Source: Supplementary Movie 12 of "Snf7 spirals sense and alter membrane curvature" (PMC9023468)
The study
The authors use high-speed atomic force microscopy (HS-AFM) to film purified budding yeast Snf7, the main ESCRT-III protein, assembling into filaments and spirals on artificial lipid bilayers. They vary the support (flat and rigid, nanopatterned, or soft) and the protein crowding to test how the assemblies and membrane affect each other.

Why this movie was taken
It belongs to the soft-support experiments. A DOPC/DOPS (6:4) bilayer lies on a PDMS layer about 10 µm thick. Snf7 spirals were formed first, then two other yeast ESCRT-III proteins, Vps2 and Vps24, were added (Snf7:Vps2:Vps24 3:1.5:1.5 µM). There are no cells and no fluorescent markers: the single greyscale panel is a surface height map, where brighter normally means higher (no height scale is printed). Scale bar 50 nm. The printed counter runs from s 001 to s 367, apparently seconds; it also equals the frame number, so about 1 frame per second is likely but not certain.

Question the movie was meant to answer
How are the filament turns arranged within a spiral after Vps2 and Vps24 are added, and does this arrangement change over time?

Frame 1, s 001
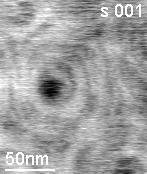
Snf7 has assembled on this soft-supported bilayer into what looks like a spiral: a filament wound in successive turns around a low centre. In earlier work, Snf7's basic membrane-binding surface holds it on negatively charged lipid such as DOPS, and its filaments curl and branch into flat spirals that have been proposed to store elastic energy, like a watch spring. Vps2 and Vps24 bind Snf7 together, recruit a second strand and alter filament curvature and rigidity, a step thought to help turn flat spirals into membrane-deforming structures. With no Vps4 or ATP listed, any rearrangement here would probably come from binding, sliding and elastic relaxation, not ATP-driven disassembly. PDMS should let the bilayer yield more than a rigid support would, so the test is whether turns regroup and whether height changes with them.

At this moment the spiral has an open core, a depression about 20 nm wide, with a shallower shelf on one side, so the innermost turn is off-centre or incomplete. Raised arcs curve around it, roughly 20 nm apart where they can be separated, but blurred and uneven. A second depression at the field's edge may be a neighbouring spiral's core. Without a height scale, the core could be bare membrane between filaments or membrane pushed into the support.

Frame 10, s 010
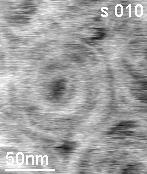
The spiral stays assembled while the surface around its outer turns becomes less even, with low gaps opening in the surrounding lattice. A gap about 70 nm from the core deepens within the first few seconds and persists. Another appears on the far side soon after and remains, though its shape changes, and a third is distinct only at the end. They lie between curved ridges that probably belong to this spiral and its neighbours. Filaments may be drawing together and exposing membrane between them, as Vps2–Vps24 bridging could do, but local membrane sinking into the soft support would look similar.

The core never regains its initial depth, yet it fluctuates, shallower, then deeper, then shallower again, so lasting closure is not established. Brightness may also be rescaled from frame to frame. Finer arcs resolve briefly beside the core near s 009, suggesting that the roughly 20 nm spacing noted earlier may include unresolved turns. Stable regrouping of the turns is not yet clear.

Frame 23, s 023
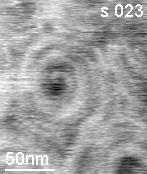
The assembly is remodelling around its edges while the spiral itself stays in place, and low gaps are moving or closing, not simply accumulating. The gap on the core's far side, between neighbouring ridges, fades by about s 017 and leaves only weak traces. The one below the core shallows, briefly returns near s 019, then gives way to a diffuse groove between this spiral and the next ridge. The earlier gaps were therefore more transient than my last note implied. Another low region at the field's edge becomes larger and darker, although slight drift may be bringing more of it into view.

Around the core, the turns now read as raised bands with clearer grooves between them, about 27 and 40–50 nm from the centre on different sides. Filaments sliding into bundles, perhaps held by Vps2–Vps24, would fit, but similar arcs blurred out at s 014, so lasting regrouping is unproven. The core remains open. At s 021–023 a faint ridge separates it from a shallower shelf. Averaged over the seconds since s 001, that ridge keeps one place and curves inward from the ring like a hook, so it is probably a partial inner turn and not a passing streak.

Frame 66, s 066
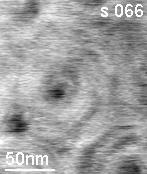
The spiral keeps its place while a gap between its outer turns and the surrounding filaments opens more persistently. The gap lies about 50 nm from the core. It is compact near s 030, spreads into a faint groove by s 037–045, returns as a roughly triangular gap by s 052–059, and is compact and deep at s 066. A triangular gap is what one would expect where several rounded spirals meet, and filaments pulling into tighter groups could widen it. Membrane yielding into the PDMS remains an alternative.

The turns are clearest at s 059–062, when several separate raised bands curve around one side of the core, some only about 10 nm apart. They blur by s 066, but averages over successive seconds show the same broad inner ring and outer bands all through this interval, so much of the blur is poorer tip tracking and the grouping is steadier than single frames suggest.

The core deepens at s 058 and lengthens from about 20 to about 31 nm as its shelf sinks, then returns to a small pit by s 066. The hook-like inner turn stays between pit and shelf throughout. The neighbours also sharpen then, so part of this deepening may be tracking. Curved bands around the depression at the field's edge strengthen the case for a neighbouring spiral.

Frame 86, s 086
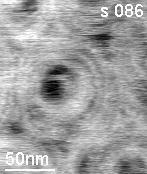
The spiral's core is opening again, as it did briefly at s 058–063. It flickers as a small pit until about s 076, then enlarges from s 079, and by s 086 the low region is roughly 20 by 35 nm. The neighbouring gap between spirals flickers independently: it is weak at s 083, deeper than at any other moment here at s 084, and weak again by s 086. Overall contrast rescaling therefore cannot explain both changes.

The former shelf has become a second deep pocket, separated from the main one by a thin ridge. That ridge lies where the hook-like inner turn has been since the start, so the turn has probably stayed in place while the membrane beside it was exposed or sank into the PDMS. Streaks across the pit make its true depth uncertain.

Around the core, a broad raised rim lies inside a groove about 40 nm from the centre, close to earlier band positions. This fits inner turns packing together, perhaps through Vps2–Vps24. Finer outer arcs resolve near s 069–073, blur, and partly return at s 086.

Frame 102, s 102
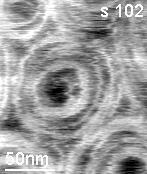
The spiral's inner ring shifts abruptly on one side, and its turns then resolve into separate rings. At s 098, within one second, the ring's upper arc moves inward by about 6 nm and a groove opens behind it. The arc is still there at s 102, so this is more than a flicker. A strand, or a bundle possibly bridged by Vps2–Vps24, probably peeled off the outer turns and slid toward the core, although a local height change would look similar.

By s 102 a broad raised ring about 23 nm from the centre is set apart from bands at roughly 37 and 50 nm. Each band is probably several filaments drawn together, but its strands are not resolved. The neighbours sharpen too, so better tip tracking is revealing order that was partly there already.

The field is a crowded lattice: ringed neighbours confirm the earlier suspicion, and triangular gaps lie where spirals meet. The outer contour is slightly faceted, probably because neighbours press together.

The ridge splitting the core is faint at s 091 but clear again by s 094, in its usual place, so the partial inner turn persists. A small pocket opens between it and the ring, distinct at s 097–102. Whether the core's membrane is also sinking remains unresolved.

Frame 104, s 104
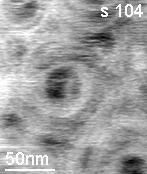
The spiral's turns are clearest at s 103, then blur at s 104, most likely without any disassembly. At s 103 the broad inner ring is flanked on one side by several narrow, nearly parallel bands. The first lies about 15 nm outside the ring and the next ones roughly 8–14 nm apart, closest together where they curve on towards the junction with the neighbouring spiral. These may be single filaments or small Vps2–Vps24-linked bundles, so the groups at s 102 contain finer structure. One second later the neighbours' rings blur as well, and simultaneous loss across separate spirals points to poorer tip tracking or contact, not unbinding. The ring's upper arc keeps its inward position through the blur, and the major gaps between spirals remain, though fainter, so the lattice appears to hold.

Inside the core, the irregular ridge noted at s 102 resolves at s 103 into a smooth arc following the inner ring, and is still faintly visible at s 104. A partial inner turn now seems likelier than a disordered loose end. The core looks slightly smaller at s 104, but the general blur prevents reading this as closure.

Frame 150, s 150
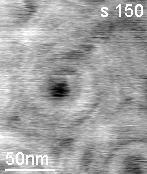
The upper arc of the spiral's inner ring switches between two positions. It springs outward at s 106, undoing the shift of s 098, stays out until s 124, then moves inward again at s 125 and stays in through s 150. Each switch takes about a second and covers about 6 nm. With the arc in, a groove opens behind it, a little over 30 nm from the core, and persists. Two preferred positions suggest a strand or small bundle that can join either the inner ring or the outer turns, as reversible lateral bridging by Vps2–Vps24 would allow; a local height change remains possible.

The core follows. Its pit is compact at times from s 112, but the upper pocket reopens at s 118 and s 121–122, giving about 34 nm in all. From s 125 the pocket is shallow and the pit is about 20 nm wide. The hook-like inner turn keeps its place between pit and pocket, so the core seems to narrow because the ring presses in, not because this end moves.

A broad rim about 27 nm out persists on one side, and the outer rings blur with the tip. The junction gap on the upper flank fades by s 112 but is deep again at s 125–126, so it fluctuates without closing.

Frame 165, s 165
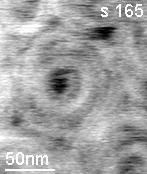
The spiral's inner turns now hold a consistent arrangement: a broad raised ring stays about 26 nm from the core's centre throughout, bounded by a groove near 40 nm that is clearest at s 160. This recurrence strengthens the case for a bundled inner band, possibly bridged by Vps2–Vps24. Outside it the order is less steady. Narrow bands curve past the lower junction at s 160, and a second raised band stands out about 42 nm from the centre on the opposite side at s 163, but both are blurred by s 165, so outer grouping remains unproven.

Inside the ring, the pit stays compact and off-centre. At s 165 a thin ridge divides it from a curved slit beneath the ring, and a grey shelf fills the other side, as a partial inner turn would.

At a junction about 70 nm out, a weak, intermittent depression becomes abruptly deep at s 165. Neighbouring filaments may have drawn apart, or membrane may have sunk into the PDMS; persistence is untested.

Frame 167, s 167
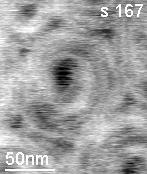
The spiral's inner end is rearranged within one second, the sharpest change so far. At s 166 the hook-like inner turn still divides the pit from the curved slit. At s 167 it is gone. Its former place is now the deepest part of one opening about 20 by 30 nm, the old pit floor beneath has risen to a shelf, and the opening's centre lies about 14 nm nearer the upper flank. The ring's upper arc moves outward by about 7 nm, while its lower and right sides and the neighbouring spirals stay within about 3 nm, so drift is not the cause.

An inner end that detached, slid round and settled on the opposite side of the core would do this. A turn leaving the membrane plane is another candidate: companion movies of spirals on the same soft support describe such inner-turn transitions. The membrane alone could also have changed height, and one frame cannot show whether the change lasts.

The broad inner band otherwise stays in place, and at s 167 a shallow groove can be followed on several sides, about 36–45 nm from the ring's centre, which supports bundled inner turns. The deep junction gap at s 165 breaks into weaker depressions at s 166–167.

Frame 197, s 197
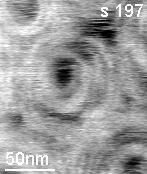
The spiral's rearranged inner end holds. From s 167 to s 197 the opening stays near the upper flank, still about 14 nm from its old place, the hook-like turn never reappears there, and the shelf beneath stays raised. Single frames vary (the pit is compact at s 177, longer at s 187–192), but the shift itself was not reversible on this timescale. A strand that has settled into new contacts, perhaps Vps2–Vps24 bridges, would explain why it does not spring back.

The inner turns also separate more cleanly from the outer ones. The broad, patchy depression below the inner band at s 167 fades by s 177. A narrow curved groove then deepens there from about s 190, and by s 197 it is about 50 nm long and roughly 36 nm from the ring's centre. A groove deepens on the opposite side from s 187, and finer outer arcs resolve by s 192. Sharper tip tracking probably helps.

Just outside the spiral, the junction gap about 65 nm out waxes and wanes, then enlarges abruptly to roughly 25 by 35 nm at s 197, with horizontal streaks that make its outline unreliable. Neighbouring turns may have pulled apart, or membrane sunk into the PDMS.

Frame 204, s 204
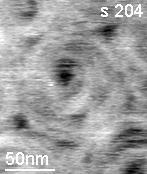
The spiral's outer turns briefly show an ordered, banded arrangement, with fine filaments nested inside broader groups. At s 198–199 several narrow arcs, roughly 9–14 nm apart, curve outside the broad inner band. By s 201 two nearly parallel grooves run along the spiral's lower flank, the inner one continuing from s 197 and the other about 25 nm further out, near the neighbouring spiral. The band between them probably holds several strands, as Vps2–Vps24 bridging could produce, but no cross-links are resolved. By s 204 both grooves have broken into short remnants and the arcs are blurred. With neighbouring rings also indistinct, poorer tip tracking is likelier than rapid unbundling.

The junction gap flickers: it weakens at s 198, is deep and streaked again at s 199, shallows at s 200–203 and is a compact pit at s 204. Its exact size in one frame therefore means little, though it stays open in some form throughout. The core keeps its new position near the upper flank, deepens at s 202–203, then looks smaller at s 204. A flexible inner turn or membrane moving on the PDMS would fit, but one frame cannot establish closure.

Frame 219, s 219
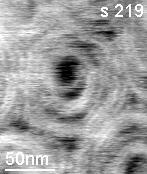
The spiral reveals its most complete grouping so far: at s 211 the inner band closes almost fully around the core, and a wide crescent-shaped trough separates it from paired outer strands on its lower flank. On the opposite flank the turns are unevenly spaced. The first lies about 14–15 nm outside the ring and the next ones 6–15 nm apart, with the closest pairs resembling doubled strands. By s 214 another arc lies within the crescent, leaving a narrower groove against the inner ring. A strand may have slid inward, perhaps to be bridged by Vps2–Vps24, or simply become resolved. The fine arcs blur again by s 217–219, in the neighbours too, but the groove under the ring persists, so the grouping probably outlasts the blur.

The core's shrinkage at s 204 was transient. By s 219 it is a deep opening about 23 by 27 nm, with a thin ridge separating it from a slit under the ring, which is deepest at s 215–219. This is the reverse of s 165–166, when the pit lay below and the slit above. The inner end therefore seems to have settled on the lower side of the core and not to be moving back; membrane yielding into the PDMS could also deepen both hollows.

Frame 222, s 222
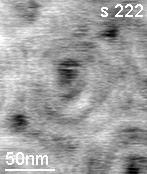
The spiral's core becomes shallower while its inner band stays in place, so the low centre is changing more than the surrounding turns. The core remains deep through s 221, then its floor turns patchy at s 222, with a streak crossing it. The loss is not just contrast, because junction gaps about 60–70 nm away and the neighbouring spiral's core are deep in the same frame. A partial inner turn may have shifted over the opening, or the membrane risen off the PDMS; with one frame, closure is unproven.

The slit under the ring nearly vanishes at s 220, returns behind a ridge at s 221 and is faint at s 222. That is faster than I would expect for turnover of a whole turn, and fits a loosely held inner end flickering in height or position.

The groove below the ring weakens but is still traceable, so the bundled inner band probably persists. The lower junction gap fades at s 220 and stays weak, while the one on the spiral's lower flank becomes compact and deep, perhaps as outer turns and neighbours readjust locally.

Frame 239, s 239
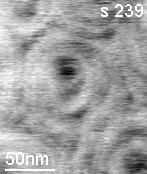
The spiral keeps its grouped inner turns while its contacts with neighbours keep rearranging. The broad inner band stays in place, and the groove beneath it sharpens into a dark crescent by s 225–228, weakens through s 236, then returns as a short, deep segment at s 239. Its return at the same place, about 38 nm from the ring's centre, favours a lasting boundary between bundles, possibly Vps2–Vps24-bridged, over chance blur.

The core is deep again by s 225, so its shallowing at s 222 was not closure. It stays open and ends as a compact pit, while the slit under the ring comes and goes, as a loose inner end might produce.

On the lower flank, the junction gap is somewhat shallower from s 232, still clear at s 238 and nearly gone at s 239, after a groove running from it along the spiral's edge stood out at s 228–236. Outer strands may have shifted into the gap, or the membrane risen off the PDMS, but a one-second loss may equally be a poor scan. On the opposite flank, a groove about 40 nm long appears at s 239, roughly 47 nm from the core; its persistence is untested.

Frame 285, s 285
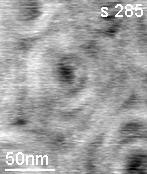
The spiral's grouping is now visible on a flank that had been blurred: its inner turns form a raised band there about 32 nm from the core, with a groove just outside it about 44 nm out. The band brightens from about s 258, the groove is sharpest at s 270, and both are still traceable at s 285. Filaments held in a bundle, possibly by Vps2–Vps24, would leave such a boundary, and the flank may also have risen. At s 270 fine arcs also resolve across the core on the far side, then blur while the coarser band remains.

The groove beneath the inner ring weakens but reappears faintly in its usual place. The opposite-flank groove from s 239 is not traceable one second later and returns only as short segments, so it was not a stable boundary.

The lower junction gap is back by s 240, so its loss at s 239 lasted about a second. It deepens to a triangle at s 247, then stays smaller through s 285.

The core, which had been narrowing slowly, becomes abruptly smaller at s 283 as the upper part of the opening fills. By s 285 it is a compact pit still on the upper side. A strand creeping inward along the ring would fit, as would membrane rising; persistence is untested.

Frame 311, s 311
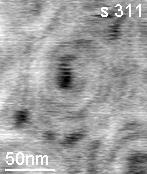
The spiral keeps its bundled inner turns while its border with the spiral below loosens. The groove beneath the inner band sharpens at s 289. By s 294 it is a crescent about 40 nm from the core, with fine nested arcs outside it, then fades to traces. A second groove on the opposite flank, roughly 30–36 nm out, is an arc at s 289 and returns at s 302–311. Recurring boundaries on both sides support a bundle, probably Vps2–Vps24-bridged, although its cross-links are unresolved.

The lower junction gap nearly closes at s 291–293, reopens from s 294 and widens to about 15 nm, staying open through s 311. A groove running from it between the two spirals is clear at s 289, and this border is on average deeper from here than before. Two separate pits appear along it at s 311, about 60 nm from the core. Outer strands may be drawing apart, or membrane sinking into PDMS; the new pits' persistence is untested.

The core stays narrow, about 13–15 nm across compared with nearly 20 nm at s 197, so the inward filling seen at s 283 has lasted. It lengthens to about 13 by 30 nm at s 311 as the slit beneath the ring fades, consistent with an inner strand lying along one side of the opening.

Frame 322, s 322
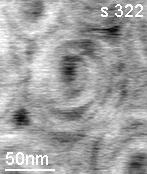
The spiral's inner band separates from its outer turns on two opposite flanks at once, good evidence that its filaments are held in groups. The upper groove, about 30–35 nm from the core, is distinct by s 315–317. The lower one breaks into offset pieces at s 315, almost blurs out at s 318, then returns as a continuous crescent at s 320 and a broader trough about 44 nm out at s 322. Reappearing in the same place suggests the bundle outlasts poor tip tracking, probably through Vps2–Vps24 bridging.

The paired border pits at s 311 were not lasting holes: they fade by s 315–318, and a single groove occupies their place at s 320, shallower at s 322. This looks like one flexible boundary between spirals, with membrane or outer strands shifting along it. The lower junction gap stays open despite weakening at s 318.

Inside the ring, the core's lower end fills into a grey shelf while its upper part stays open, consistent with a mobile inner turn, though membrane rising off the PDMS would look similar.

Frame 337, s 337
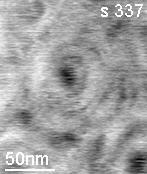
The spiral's inner bundle looks less sharply separated below: the broad trough beneath its inner band shallows abruptly after s 322 and is only a faint, streaky groove in most frames from s 325 to s 337. Averaged over these seconds it remains a shallow groove in the same place, so the boundary is filled in, not lost. Grooves elsewhere stay resolved for much of this time, so poor tip tracking is not the whole explanation. Outer strands may have slid inward toward the band, or membrane risen off the PDMS. The bundle therefore persists, but the depth of its lower boundary is changeable.

On the right flank, separate outer bands recur at s 325–327 and s 337, with grooves roughly 43, 58 and 69 nm from the core, consistent with small groups of strands. The upper groove weakens by s 337.

The border with the spiral below changes from offset pits to a continuous groove at s 332, then a compact pit, as a flexible contact would. By s 335–337 the core's deep part lies lower, with a shelf above, the reverse of s 322, which fits a flexible inner end shifting within the opening.

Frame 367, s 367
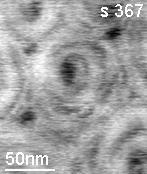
The spiral keeps its grouped arrangement to the end, with an inner bundle now outlined on three sides. The upper groove, weak at s 337, deepens by s 347 and stays traceable to the end. The lower crescent, shallow but never quite absent, is clearer at s 342 and sharpens at s 352. At s 362 grooves roughly 37–42 nm from the core curve above, beside and below the inner band, with finer arcs inside it. They weaken by s 367 but keep their positions. Vps2–Vps24 bridging probably holds these strands together, though the boundaries recur without clear progressive tightening.

The core's deep part is at its upper end at s 342, but from about s 347 its centre lies roughly 5–7 nm lower and stays there, elongated to about 14 by 25 nm. A fine arc beside it at s 362–367 supports a partial inner turn along one side of the opening.

The border groove with the spiral below is continuous at s 352, then fades. A new gap opens where the spiral meets its upper neighbour, clear at s 352 and again at s 362, while the junction gap on the other upper side deepens only in the last frame. Outer turns or membrane yielding on the PDMS could explain both.

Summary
Snf7 polymerises on negatively charged membrane into curved filaments that wind into flat spirals. In other work, adding Vps24 and Vps2 forms a second, parallel strand beside the Snf7 filament (PMC7260168) and promotes lateral association and bundling (PMC8143795). Here, a spiral with a low core sits among crowded neighbours. Single frames sharpen and blur, but averages over successive seconds show a broad inner ring and outer bands from the start, with a hook-like partial inner turn beside the pit. That hook keeps its place until s 166. The ring's upper arc switches inward at s 098, out at s 106 and in again at s 125. Then, between s 166 and s 167, the hook vanishes, the arc moves out and the opening jumps about 14 nm toward the upper flank, while neighbours stay within about 3 nm. It never returns. The groove beneath the ring deepens from about s 190, and the core later narrows from about 20 to 13–15 nm across. The spiral neither disassembles nor shows clear net growth. With no Vps4 or ATP listed, binding, sliding, elastic release and membrane yielding on the PDMS are the likeliest causes. No dome or cone is evident, but there is no height scale.

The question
The turns are unevenly spaced. A broad inner ring, probably several strands, is followed on the right flank by a band about 14–15 nm further out and then by bands roughly 6–15 nm apart, with nearly the same pattern at s 102–103 and s 211–214. Below, a groove some 36–44 nm from the core separates the ring from outer strands. The arrangement changes in two ways. Grooves and junction gaps fluctuate reversibly over seconds, and tip tracking accounts for part of this because neighbours blur together. The inner turns also change in steps: two reversible switches before s 125, then a lasting one at s 167. There is no steady tightening of the outer bands. The movie shows no stage before Vps2 and Vps24 were added. Turn spacings in a companion movie of Snf7-only spirals on PDMS, at coarser sampling, overlap broadly with these, so spacing alone does not tie the grouping to Vps2–Vps24.

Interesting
First, the s 167 step is fast, local and lasting, as expected if a strained inner end let go and found new contacts. I am confident that it happened and not sure how. In companion movies, inner turns on the same soft support make out-of-plane transitions, and this could be one. Calibrated heights before and after, and an end-capping Snf7 mutant, could separate sliding from lifting.

Second, the ring's upper arc has two preferred positions about 6 nm apart, each held for seconds to tens of seconds. This may be one strand or bundle exchanging bridges between inner and outer turns. Confidence is moderate, because a height change could look alike. Varying the Vps2–Vps24 dose and measuring dwell times would test it.

Third, junction gaps change without the lattice coming apart: the lower one all but vanishes at s 239 and is back at s 240, and the upper one weakens at s 198 and is deep again at s 199. Flexible outer turns, membrane dipping into PDMS or tip streaks could explain this. Varying PDMS stiffness and tip force would help separate them.

